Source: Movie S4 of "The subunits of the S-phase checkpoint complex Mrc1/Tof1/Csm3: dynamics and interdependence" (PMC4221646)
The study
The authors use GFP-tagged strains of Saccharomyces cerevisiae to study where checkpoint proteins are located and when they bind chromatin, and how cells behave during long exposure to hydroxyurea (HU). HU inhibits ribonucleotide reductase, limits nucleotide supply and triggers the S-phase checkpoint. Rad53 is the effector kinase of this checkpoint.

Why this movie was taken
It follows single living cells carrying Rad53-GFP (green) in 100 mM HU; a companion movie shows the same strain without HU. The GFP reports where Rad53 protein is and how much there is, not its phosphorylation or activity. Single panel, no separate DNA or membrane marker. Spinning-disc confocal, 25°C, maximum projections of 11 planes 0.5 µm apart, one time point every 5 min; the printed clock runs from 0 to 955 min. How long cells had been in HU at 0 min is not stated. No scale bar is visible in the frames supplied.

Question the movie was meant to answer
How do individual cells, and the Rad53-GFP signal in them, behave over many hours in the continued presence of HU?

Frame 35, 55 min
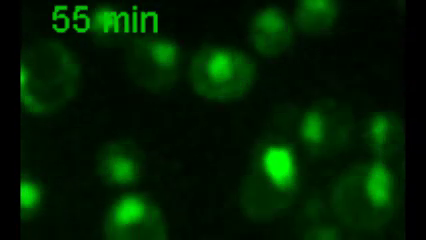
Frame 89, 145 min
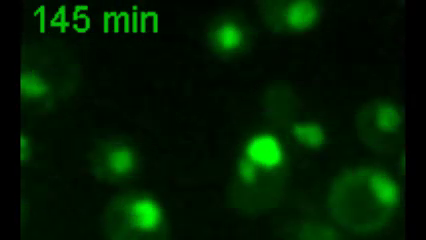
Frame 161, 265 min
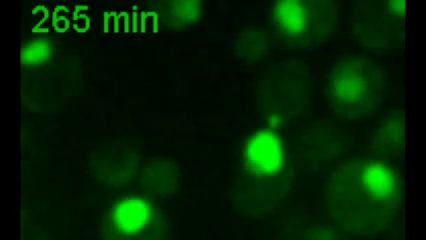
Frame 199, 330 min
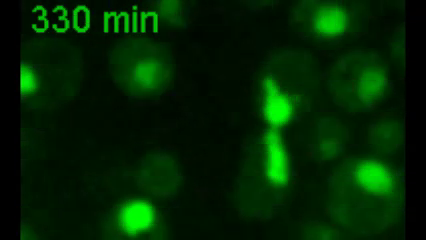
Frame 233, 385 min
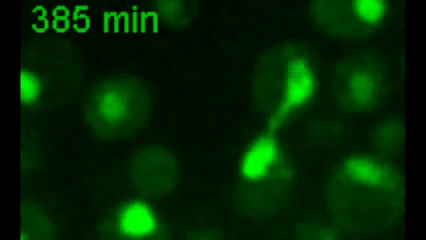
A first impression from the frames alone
Products of early divisions in HU show no later bud and fade, while products of long-delayed divisions rebud within about an hour. Seen: the lower-right cell divides its nucleus by about 65 min. It then shows one undivided nucleus and no visible bud for almost 900 min, ending at about a quarter of its peak Rad53 signal. Its daughter and both bodies of the 155–160 min division also dim without a visible bud. By contrast, nucleus-free bodies appear 65–70 min after the 400 min division and 50–55 min after the 735 min division. HU is not expected to block Start, so early dividers that had finished S phase should bud and then stall in the next S phase. Inference: early passage through mitosis may have carried under-replicated or damaged chromosomes, or these cells may have become quiescent or inviable, while long restraint preserved the ability to cycle. The sample is about four early products, and depth changes complicate three of them. The lower-right cell is the strongest case because its outline and nucleus stay in view.

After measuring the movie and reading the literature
Some hydroxyurea-treated cells stop budding after an early division
In yeast held in a drug that starves DNA copying, one large cell that divided early showed no visible new bud for about 15 hours and lost most of its fluorescent checkpoint protein, while one long-delayed clone kept budding, but too few cells stay fully in view to say that the timing of division decides their fate.

The tests that would settle this claim cannot be run here: there is no viability, DNA or bud-neck marker, no z-stack and no second Rad53-GFP movie in HU. What follows is description of a handful of cells.

Hydroxyurea slows DNA copying, and the paper says yeast cells eventually adapt and keep cycling slowly. The first reader saw a split: cells dividing early never bud again and fade, while cells held back for hours divide and rebud within about an hour.

On the early side, 0 of 4 products of 2 divisions show a visible bud, but only 1 of 4 is clearly followed to the end. That large lower-right cell sends a nucleus into its bud at 45-65 min and then keeps one nucleus and no bud body to 955 min. Its Rad53 signal recovers to a maximum near 260-320 min, then falls to 28% of it, with the cytoplasm falling in step: loss from the whole cell, not export. But the cell touches the image border from about 350 min while haze rises from 6 to 28, so a hidden bud and some optical dimming cannot be excluded. Two other products drop to low signal by 285 min and the last vanishes in one step after 480 min. Their shared division at 155 min was not prompt: the nucleus was already stretched at 80 min.

On the late side, 4 of 4 products of 2 divisions have a body beside them, but all are one clone and only 3 have a clean start, 60-90 min after division. The fourth lies where a faint older body already sat. A second delayed lineage shows one body that cannot be assigned. Against the contrast, one member of the bright clone loses its compact nucleus at 655-680 min, and a cell of unknown history stays unbudded and dims. The late clone's interval resembles that of an untreated mother (65-75 min).

The other HU movie, with Mrc1-GFP, is mixed. After a prompt division, 0 of 2 products rebud within 90 min, but the daughter does after 335-365 min, and the mother's nuclear threads suggest an unseen bud. After a later division, 0 of 2 rebud within 145 min. A budded cell that did not divide deteriorates.

Prolonged S/G2 arrest is known to cost viability, and DNA damage to delay budding. I conclude that unequal fates exist in these few cells, but a link to the time before division is not established. The source text and the figures I could view do not report it; Figure S2's images could not be opened.

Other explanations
1. Hidden or cropped buds, with fading from depth, haze and bleaching (about 20%). For: right edge at the image border; background rises 6 to 28; threads without visible buds in the Mrc1 movie. Against: outline followed for hours, no anaphase seen in about 890 min, the bright clone does not fade alike, and the nucleus brightens at 260-320 min.
2. True link between lack of restraint and later withdrawal, through under-replicated or damaged chromosomes (about 8%). For: order of events; weak parallel in the other HU movie. Against: the first early divider was already budded at 0-20 min, so it may have finished S phase before HU acted; no damage or DNA marker; 2 early divisions, one of them not prompt.
3. Long G1 or Start delay in HU or under repeated 488 nm exposure (about 10%). For: the other movie's daughter rebuds after 335-365 min. Against: about 890 min is much longer, and Rad53 signal falls.
4. Replicatively old or individually sick mother (about 5%). For: largest cell, vacuole-like dark centre, later flattened nucleus. Against: its small new daughter also shows no bud.

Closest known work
Nearest on fate, PMC4792543 (opened, passages): long arrest in S/G2 or mitosis costs yeast colony-forming ability while G1 arrest does not. It points against long restraint preserving cycling; it uses arrest mutants, and HU only to synchronise.
Nearest on the experiment, PMC4221646 (opened): same cells; reports prolonged but continuing cycles in 100 mM HU, not division-time-dependent fate.
PMC8424871 (opened, passages): DNA damage delays budding at G1/S through checkpoint proteins; a plausible Start delay, but with MMS in alpha-factor-arrested cells, not chronic HU.
PMC11630823 (abstract only): arrest and adaptation after a double-strand break; not HU.
PMC5126785 (abstract only): review of HU cell killing.
Alvino and co-workers on slow replication in HU is cited by the source but was not found by my search and not read.
Left as new: only the single-cell description of one early divider that shows no bud for about 890 min with falling Rad53-GFP; the link to timing is not established.

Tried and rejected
Repeated or spliced clock points: none. Nuclear export of Rad53 as the cause of fading: rejected, cytoplasm falls in parallel. Steady bleaching as the whole cause: unlikely, the nucleus brightens at 260-320 min before falling. Tracking the top-centre cell by local maximum: failed, values switch to neighbours and the clock text, so not used. Aligned averages to reveal a hidden bud: none found, but the border limits the test; a similar stretched view does show buds of the bright clone. Following the lower-left daughter after 695 min: identity lost. Clean start time for the right-hand late bud: not obtained, a faint older body lies there. Literature searches found no report of rebudding against pre-anaphase delay in HU.

